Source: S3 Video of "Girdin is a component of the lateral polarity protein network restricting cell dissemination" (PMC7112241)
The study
The authors ask what Girdin does in epithelial polarity and tissue organization, using Drosophila embryos and the human colon carcinoma line Caco-2. Grown in 3D culture with 2% Geltrex, unmodified Caco-2 cells form cysts: a single layer of cells around a central, fluid-filled lumen, with their apical side facing the lumen.

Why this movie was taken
It is one of a set of live recordings comparing control cysts (scrambled shRNA) with cysts in which GIRDIN is knocked down by a lentiviral shRNA. This one shows a GIRDIN-knockdown cyst. Cells were cultured for 7 days, then imaged every 20 min for 26 h on a confocal microscope with a 20x objective, at 37°C and 5% CO2. The view is a single greyscale panel that looks like transmitted light; no fluorescent marker is described for it. No clock or scale bar is visible in the first and last frames.

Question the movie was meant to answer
How do the shape, outline and cell arrangement of a GIRDIN-knockdown cyst behave over about a day?

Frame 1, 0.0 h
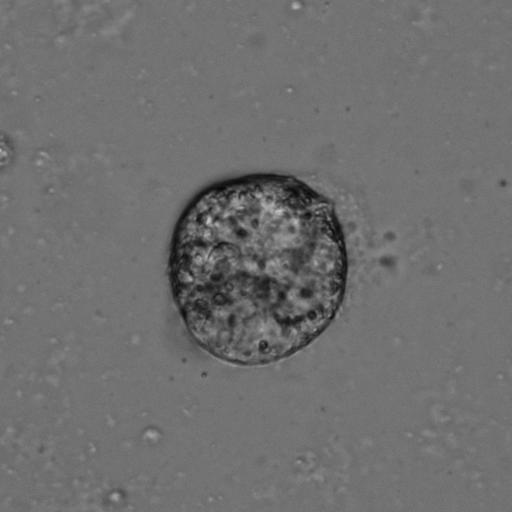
This cyst is a closed epithelium built by Caco-2 cells. Normally, integrins anchor each cell's basal side to the surrounding Geltrex, cadherin-based junctions couple neighbouring cells to one another's actomyosin, and tight junctions seal off the apical side, where ion and water transport inflates a single lumen. Oriented divisions and balanced junctional tension then keep the wall one cell thick. In other work Girdin binds the polarity protein PAR3 and links cadherin–catenin complexes to actin (PMC5119889), so its depletion could weaken cell–cell cohesion, apical–basal identity or both. The movie asks whether a cyst short of Girdin can hold its shape and keep its cells together for a day.

At the start, after seven days of growth, the cells still form one compact, nearly round mass with a mostly smooth, sharp boundary, so cohesion and surface tension are holding at the tissue scale. A small notch and peak on one shoulder marks a local irregularity, perhaps a cell bulging or poorly integrated. Inside, granules and small round vacuole-like bodies fill the view, and no clear lumen stands out. An unmodified cyst filmed the same way shows a distinct wall around a wide, smooth lumen, so its absence here probably means that cells have filled or subdivided the cavity. Small or out-of-plane lumens cannot be excluded.

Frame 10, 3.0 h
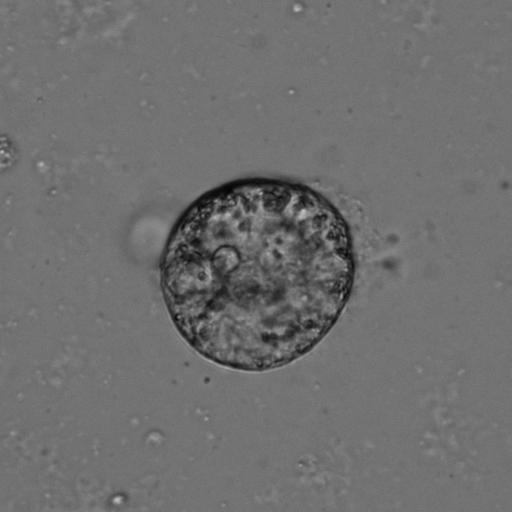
The knockdown cyst is rounding up and swelling slightly while its cells stay together. The notch on its shoulder smooths out within the first hour, and the mass then widens steadily by nearly a tenth while its height barely changes, leaving a more circular outline. Smoothing a local dent this way suggests that junctional tension still spreads across the outer cells and pulls an irregular spot back into line, so Girdin loss has not broken cohesion here. The gradual widening probably reflects fluid entering one or more lumens, though cell growth or flattening could contribute.

Inside, granular clusters rearrange and line the periphery more distinctly, while one round, sharply bounded body persists off-centre. It could be a large vacuole, a small separate lumen or a rounded cell; without an apical marker these cannot be told apart. A blurred round object beside the cyst from about 2 h lies out of focus, and nothing shows that the cyst shed it.

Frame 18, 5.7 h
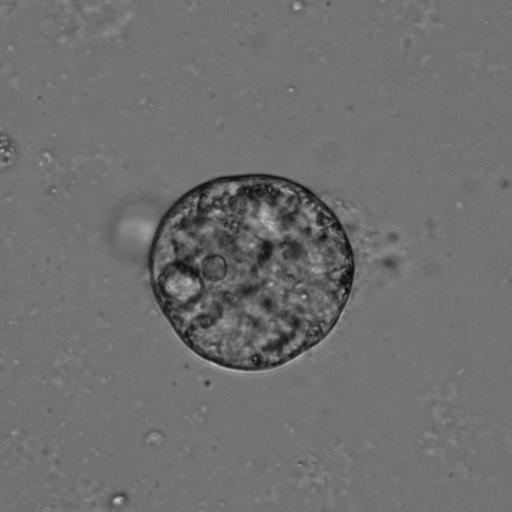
The knockdown cyst keeps expanding, but now mainly on one side: its width grows by about 6% while its height changes by only 1–2%. The far wall barely moves, and most of the advance occurs on the flank containing a bright compartment just beneath the surface. The outline remains continuous, though that flank is slightly flattened below the compartment. The outer cells therefore still hold together as the mass stretches unevenly, perhaps because fluid pressure, cell packing or Geltrex resistance differs around the cyst.

From about 4 h, the bright compartment becomes rounder and gains a distinct dark border, which persists to 5.7 h. It may be a secondary lumen or large vacuole filling with fluid; a rounded or dying cell is also possible, and a focal shift could sharpen its edge. The neighbouring round body shifts outward with this flank and becomes slightly angular, as if pressed by its surroundings. No single central lumen emerges, so the direct cause of swelling remains unresolved.

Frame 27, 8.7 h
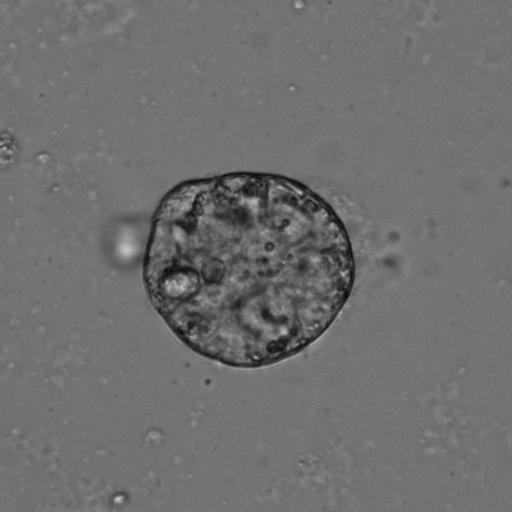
The knockdown cyst is losing its even curvature while its outer cells stay joined. Overall swelling has slowed: it widens by only about 3–4%, again toward the flank with the bright compartment, and its height is unchanged. From about 7.3 h a shoulder forms on that side, and by 8.7 h a shallow dent separates it from the neighbouring wall. Dark granular clusters lie inward of the shoulder, leaving a clearer zone beneath the surface. One or a few cells probably bulge there because tension, packing or matrix resistance has become locally uneven. Girdin loss could favour this, but without a control cyst here that is a guess. The blurred object beside the shoulder shifts along it, but contact is not shown.

The bright compartment becomes oval and slightly smaller, which weakens my earlier idea that it was filling with fluid; compression, fluid loss or a focal shift fits better. A chain of granules deeper inside breaks up, so the contents are still being rearranged.

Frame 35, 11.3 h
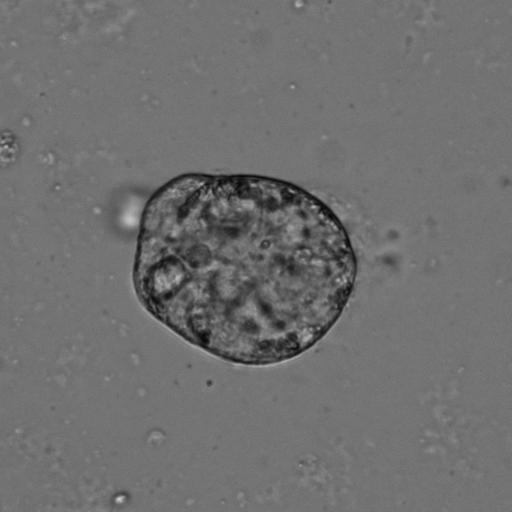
The knockdown cyst is changing from a rounded mass into a lopsided one, with one flank pushing out as a broad lobe. It widens by about 6%, mostly toward that flank, while its height falls slightly, so much of this may be redistribution of cells and contents rather than swelling. The shoulder's dent persists, and a second one appears below the bright compartment around 10 h, easing to a flattened stretch by 11.3 h. Inward of the shoulder, dark granules condense into a wedge angled toward the first dent, perhaps marking a boundary between the lobe's cells and the rest. Uneven cortical tension, local crowding or softer matrix could all produce this; the unbroken outline shows that the cells still cohere.

The bright compartment becomes rounder and larger again, so the shrinkage I noted at 8.7 h was not lasting. Refilling, released compression or a focal shift could explain it. Its round neighbour moves with it, suggesting that both are carried by the deforming tissue.

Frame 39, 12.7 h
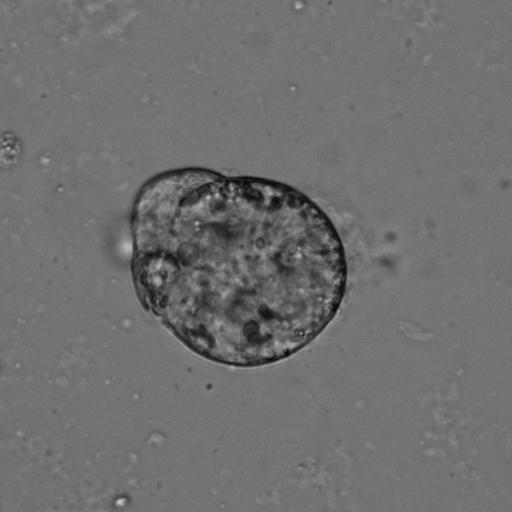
The knockdown cyst is partitioning into two rounded domains that remain attached. The lobe on the shoulder swells outward, and by 12.7 h the shallow dent beside it has become a sharp cleft where the lobe slightly overhangs its neighbour. The granular wedge now follows an arc running inward from the cleft and continuing the curve of the main mass, which supports my earlier idea of a boundary. Meanwhile the far wall draws inward: total width falls about 4% while height rises about 4%, reversing the earlier widening. Each group of cells is probably rounding under its own cortical tension, with weaker coupling across the boundary. A fluid-filled blister or cells squeezed out by contraction of the main mass could look similar.

A small step appears in the outline below the bright compartment, perhaps the lobe's other edge. That compartment loses its clean rim and gains dark material inside from 12.0 h, making a simple fluid-filled lumen less likely, although focus may contribute.

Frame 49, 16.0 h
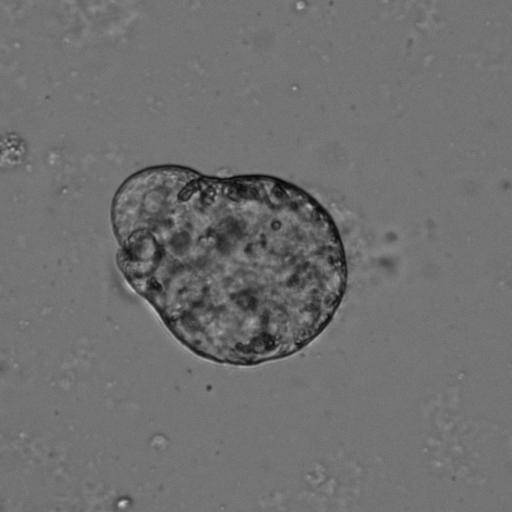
The knockdown cyst is extending its lobe outward while the main mass stays in place: total width grows by about 9–10%, almost all on the lobe's side, with height and the far wall nearly unchanged. The lobe still overhangs its neighbour at 14.3 h; from 14.7 h the cleft opens into a shallow saddle, apart from a small step that returns briefly at 15.7 h, and the granular wedge shortens toward it. This weakens my idea of a boundary deepening between two separating domains; the lobe may instead partly overlap the main mass and be sliding or rolling clear of it, still joined by a continuous surface. Cell rearrangement, local pressure or yielding matrix could drive the extension.

A pale round body, already faint in the lobe at 12.3 h, becomes distinct from 13.3 h. It may be a nucleus or vacuole, so the lobe probably contains cells rather than only fluid.

The bright compartment moves outward and regains its rim, so its earlier blurring was not a lasting breakdown. By 16.0 h a notch separates it from the lobe and the flank below turns concave, so the outline is now irregular at several sites, although the cells still cohere. The blurred object beside the lobe has slipped along this flank and now shows only as a bright rim below the compartment.

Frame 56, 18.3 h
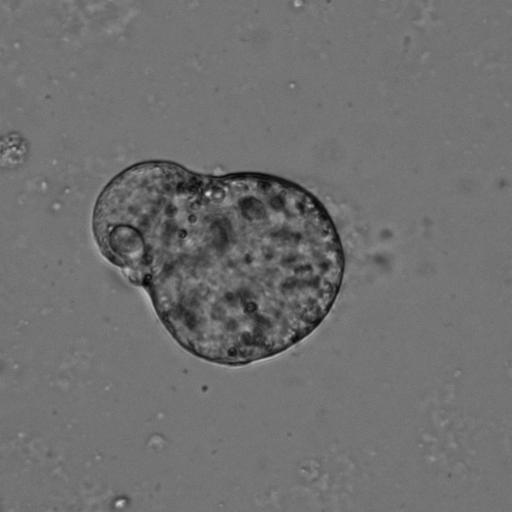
The knockdown cyst is becoming a two-lobed body with a waist. The lobe pushes out further, adding about 6–7% to total width while the far wall stays put and height rises only about 2%. The bright compartment moves outward with it: the notch between them disappears by 17.3 h, leaving the compartment inside the lobe's smooth contour. The lower constriction shifts below it, to a small bulge and a dark granular spot where the outline turns sharply inward.

At 17.3 h a faint line crosses the waist from the saddle toward the compartment, then blurs by 18.3 h. This partly revives the boundary idea I weakened at 16.0 h: two groups of cells may be rounding separately with reduced tension coupling across the waist, although overlapping walls could look similar. Their shared surface stays continuous, so the lobe is not detaching.

The compartment's smooth, sharp rim from 17.3 h again favours a vacuole or small lumen, but a rounded cell or better focus remains possible.

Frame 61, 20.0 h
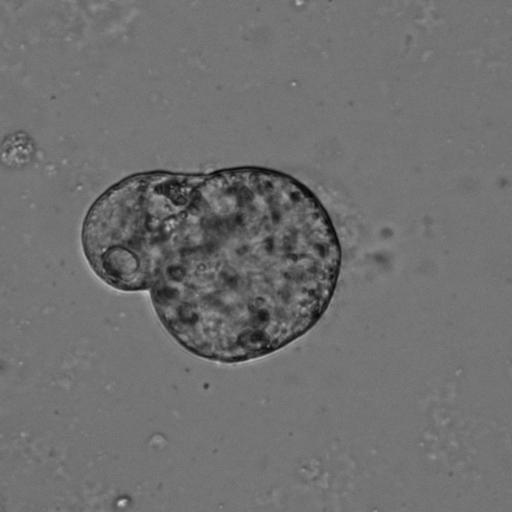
The knockdown cyst is now reshaping its waist more than growing: the lobe swings around its attachment, so one side of the waist opens while the other pinches. The lobe's crown sinks and the saddle flattens, while the opposite constriction sharpens into a cleft, most clearly between 19.3 and 19.7 h. The small bulge and dark spot there merge into the contour. Width rises only about 3% and height falls about 4%, which fits redistribution better than inflation. Cells may be contracting or rearranging unevenly across the waist; partial rotation of the lobe or whole cyst would look similar.

From 18.7 h an arc separates the lobe's finer-textured interior from the coarsely granular main mass, becoming less distinct at 20.0 h. Its return strengthens the two-domain idea, although the shared outline still shows cohesion. The round compartment travels with the lobe and keeps its rim, so it is probably embedded there. Below the saddle, dark material and bright vesicles gather into a larger patch, perhaps debris, vacuoles or stressed cells.

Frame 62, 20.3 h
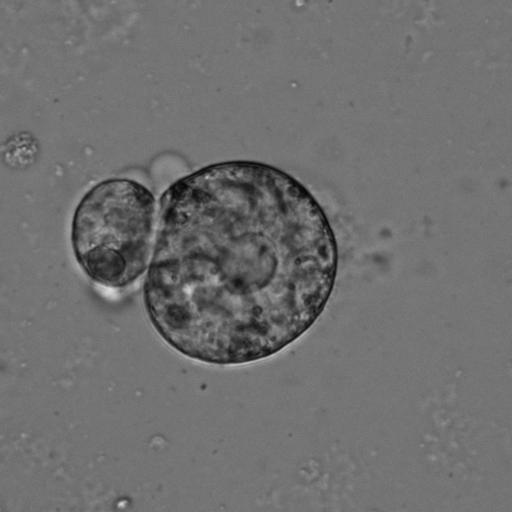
The knockdown cyst abruptly divides into two rounded bodies, after hours of slow lobing. Within one 20-min interval the shared outline at the saddle is lost, and a bright gap now runs along the whole interface. The main mass closes into a nearly complete circle, while the lobe becomes a compact oval displaced slightly outward. Such fast rounding suggests that the remaining cell–cell contacts at the waist gave way and each cortex recoiled under its own tension. Weakened junction–actin coupling without Girdin could explain this, but junctions are not visible here. My 18.3 h statement that the lobe was not detaching now looks short-lived, although a bridge outside the focal plane remains possible.

Smooth, pale bodies appear beside the upper cleft and may be blebs from damaged cells or extruded material. The bright, blurred body below the lobe is less telling: a bright out-of-focus rim lay along that flank at times from about 15.7 to 19.3 h, so this is probably the object that has sat beside the cyst for hours, now uncovered. The round compartment stays in the lobe but darkens, and a large circular outline appears in the main mass. Either could reflect changed contents or a shifted focal plane.

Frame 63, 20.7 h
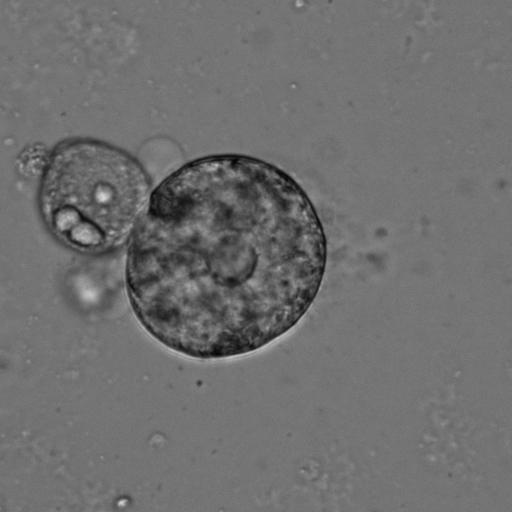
The detached lobe swells and changes texture within 20 min while rolling outward along the main mass, and the two bodies still touch. Its projected area grows by roughly 40–50%, and its coarse granular interior becomes pale and finely speckled. Swelling this fast is too quick for growth. Water entry into damaged cells is a plausible cause, as in cells losing membrane integrity, and the thin-walled, bleb-like sphere persisting at the cleft fits that. The lobe's softer edge, beside a main mass that stays sharp, means that flattening or a tilt of the lobe out of the focal plane may exaggerate the change.

Where the round compartment was, two bright, dark-rimmed bodies now press together, with another nearby. They may be vacuoles, or the compartment split or seen at another depth; my lumen reading remains unproven.

The main mass stays rounded and contrasty, with its cross-section changing by only about 2%, so its outer cells still cohere and the swelling is confined to the lobe. Dark granules gather at an angular notch by the former waist, perhaps where torn contacts are contracting. The bright body below the lobe no longer adjoins it; because it probably predates the split, it is more likely old debris than newly extruded material.

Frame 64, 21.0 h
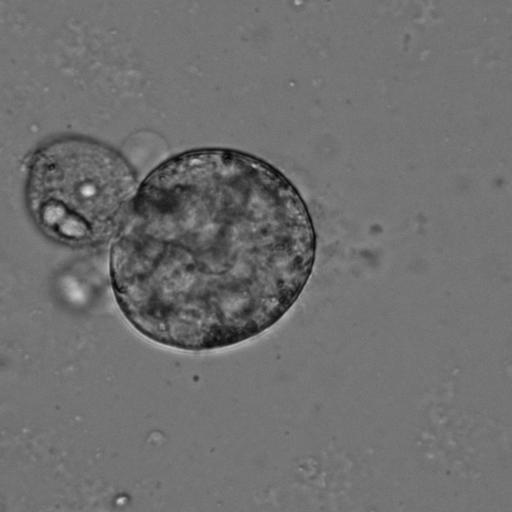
The two bodies stay pressed together and move as one unit, so separation has stalled. Relative to the surrounding debris, the main mass, lobe, thin-walled sphere and blurred bright body all shift together by about a twentieth of the cyst's diameter. They may be linked by remaining contacts or carried by the same yielding matrix. That weakens my 20.7 h reading of the bright body as free debris. The lobe rides over the granular cluster that lay outside its edge.

The lobe has stopped swelling and keeps its pale, speckled interior and paired bright bodies. A brief burst of water entry that has reached a limit would fit, but its viability is unknown. The main mass keeps its size, widening only about 2%, yet its edge facing the lobe becomes flatter and less distinct as the angular notch softens. Contact may be broadening there, or the lobe may overlap it. Within the main mass, the circular outline fades to a lower arc that meets another curve, more like vacuole, lumen or cell borders crossing the focal plane than one stable lumen.

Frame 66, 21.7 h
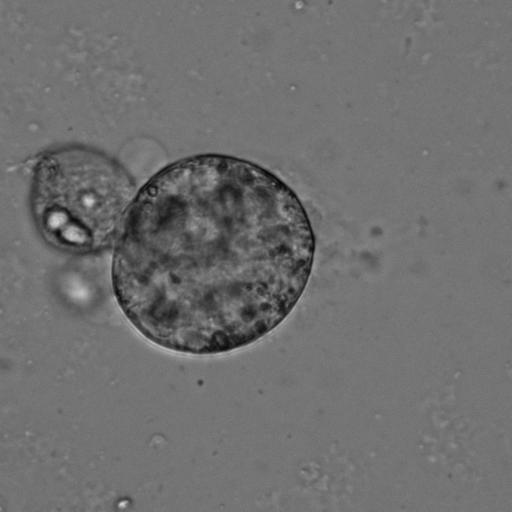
The main mass is restoring a smooth, rounded wall where the lobe tore away, while the lobe beside it shrinks slightly and is drawn to a corner. By 21.7 h the angular notch is gone and the main mass curves almost evenly past the contact, at nearly constant size. This fits remaining cells joining into a continuous, tensioned surface, and it weakens my 21.0 h idea of broadening contact. A change in how the two bodies overlap could look similar.

The lobe loses roughly a tenth of its area, so its swelling has not resumed. Its outer pole becomes angular at the granular cluster, and thin wisps lengthen outward from there. They may be matrix strands or retraction fibres pulling on the surface, or material leaking from damaged cells.

Inside the main mass, the curved lines vanish by 21.3 h, supporting borders crossing the focal plane over a stable lumen. Small, dark-rimmed bodies become distinct near the wall by 21.7 h, perhaps vacuoles or dying-cell fragments.

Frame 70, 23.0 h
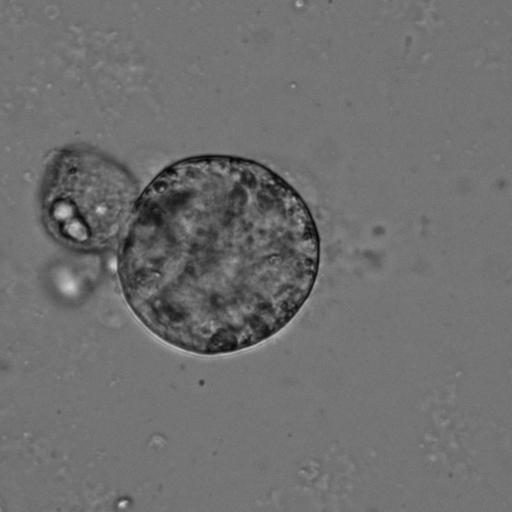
The main mass holds its closed, rounded form while the lobe beside it keeps shrinking. The main mass stays within about 2% of its earlier size and its outline remains smooth, so its outer cells still act as one tensioned sheet after losing their neighbours. The lobe loses roughly another 7% of its projected area, mostly as its outer pole draws inward. The wisps there shorten to a small tuft by 23.0 h, which fits retraction fibres or matrix strands releasing, though loss of focus could hide some of them. Volume loss from damaged cells or cortical contraction could drive the shrinkage; nothing here shows whether the lobe is alive.

The two bodies remain in contact and shift slightly together, but the blurred bright body drifts the other way, weakening my 21.0 h idea that it was linked to them. A small bright particle appears against the main mass at 22.7 h and lies near the contact by 23.0 h, probably debris. The thin-walled sphere dims at the cleft but a faint patch remains, so loss of focus is likelier than bursting.

Inside the main mass, dark material gathers near the contact and then breaks up, so its cells or contents are still rearranging without a clear single lumen.

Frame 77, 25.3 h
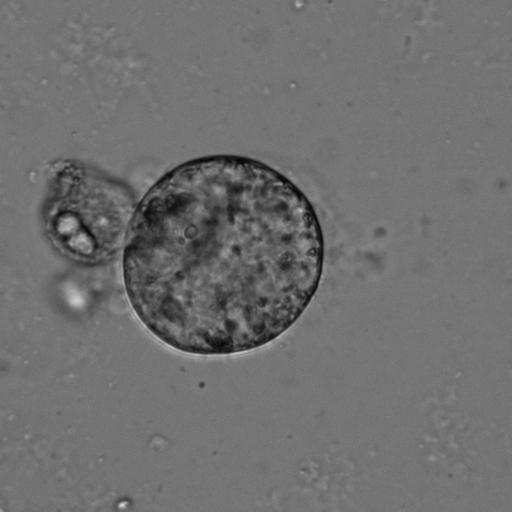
The main mass has settled into a stable, closed epithelial body, while the lobe beside it keeps shrinking and distorting without detaching or rejoining. A shallow dent at the contact, clearest at 23.7 h, smooths out by 25.3 h while the main mass's size stays within a few per cent. This supports my reading that its remaining outer cells share tension and can repair local irregularities even with Girdin depleted.

The lobe slides along the main mass and loses about a fifth of its projected area, and its outer pole narrows into a granular peak by 24.7 h. By 25.3 h it is back to about the area it had just after the split, so the whole of that sudden swelling has now been given back. Slow leakage through damaged membranes, cortical contraction or a gradual return toward the focal plane could each do this, while adhesion to matrix or debris may hold the peak as the rest shrinks. The paired bodies move with the lobe. The blurred bright body now does too, which partly restores the link I doubted at 23.0 h. The thin-walled sphere at the cleft is plain again at 24.3 h, so it had not burst.

In the main mass, a small, sharp-rimmed sphere is visible from 24.3 h, probably a vacuole coming into focus or newly formed. A single lumen remains unresolved.

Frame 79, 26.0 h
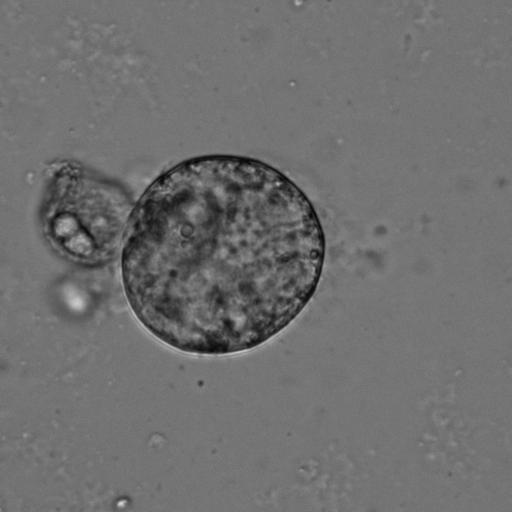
The main mass is holding its size and closed surface to the end, so its outer cells still cohere. It looks about 2% wider at 25.7 h, but its cross-section scatters by that much between frames, and its far wall has been creeping the same way since about 22 h as the whole body shifts. I therefore do not read this as a new bulge. The flank below the far wall is flattened at 25.7–26.0 h, as it also was at 24.3 h; local tension there probably rises and falls without building up as the first shoulder did.

Inside that half, granules redistribute and fine lines run inward from the wall by 26.0 h, possibly cell borders entering focus. The sharp-rimmed sphere keeps its size and place, which favours a lasting vacuole, and no single lumen is evident.

The lobe barely changes and stays in contact. Over the day, this Girdin-depleted cyst lobed and then split abruptly, yet its larger part kept a cohesive surface. A control cyst filmed the same way stayed one round body with a clear lumen, which fits a role for Girdin in cohesion, but one cyst of each kind cannot prove that its loss caused this split.

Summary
Caco-2 cells normally hold a cyst together by sharing actomyosin tension through cadherin junctions, anchoring to the matrix through integrins, and pumping fluid into a sealed apical lumen. This Girdin-depleted cyst began as a compact, nearly round mass without a visible central lumen. It smoothed a small surface notch within about the first hour and widened, increasingly toward one flank. A shoulder formed there from about 7.3 h and became a broad lobe by 11.3 h. The lobe extended through 16.0–18.3 h, leaving a waist that sharpened on one side by 20.0 h.

Between 20.0 and 20.3 h the mass abruptly divided into two touching, rounded bodies, probably because contacts at the waist failed and each cortex recoiled. The lobe swelled and turned pale by 20.7 h, then shrank slowly and was back to its size at the split by 25.3 h. The main mass smoothed its wall by 21.7 h and stayed rounded and nearly constant in size to 26.0 h, so its outer cells probably still shared tension.

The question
The movie answers partly. The outline is clear: the cyst is compact at 0.0 h, lopsided at 11.3 h, two-lobed with a waist at 20.0 h, and two touching bodies from 20.3 h. The frames at 21.0 and 26.0 h show a rounded main mass beside a pale, later shrunken lobe. Cohesion therefore failed locally while the larger part stayed together, although a bridge outside the focal plane cannot be excluded.

Cell arrangement is only partly resolved. An unmodified cyst filmed the same way shows a distinct wall around one wide lumen throughout and stays nearly circular for 26 h, even while cells bulge into its lumen. This cyst shows no such lumen, so its cavity is probably filled or divided, but apical surfaces, junctions and small lumens are not visible. The unmodified cyst also widened, by about an eighth in its first 8–10 h, so early swelling is not itself a sign of Girdin loss; lobing and splitting are what differ. Single chosen cysts cannot show that Girdin loss caused the split.

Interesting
1. Slow lobing ended in a split within one 20-min interval. Two other knockdown cysts in the set also broke their smooth outline between consecutive frames, near 9.5 h and 8.2 h, and one of them fell apart. The waist may store tension until weakened junctions fail; pressure from hidden fluid could also burst the wall. I am confident of the timing, but not of the cause. Faster imaging with E-cadherin and myosin reporters, laser cuts at the waist, or myosin inhibition could separate these.

2. The lobe gained roughly 40–50% in projected area within 20 min of the split, became pale, then lost all of that gain over about 4.5 h. Membrane damage with water entry is plausible, but flattening or focus could contribute. Its cell content is also uncertain. Propidium iodide, a caspase reporter, a nuclear label and z-stacks would test viability, cell number and volume.

3. The main mass regained a smooth outline within about 1.5 h, at a diameter slightly larger than the whole starting cyst's. The remaining cells may have resealed the wall, or an intact wall may have lain beneath the lobe; an arc between the two from 18.7 h, before the split, favours the second. I am moderately sure of the rounding, unsure of resealing. ZO-1 and membrane reporters, dextran exclusion and more matched controls would test this.

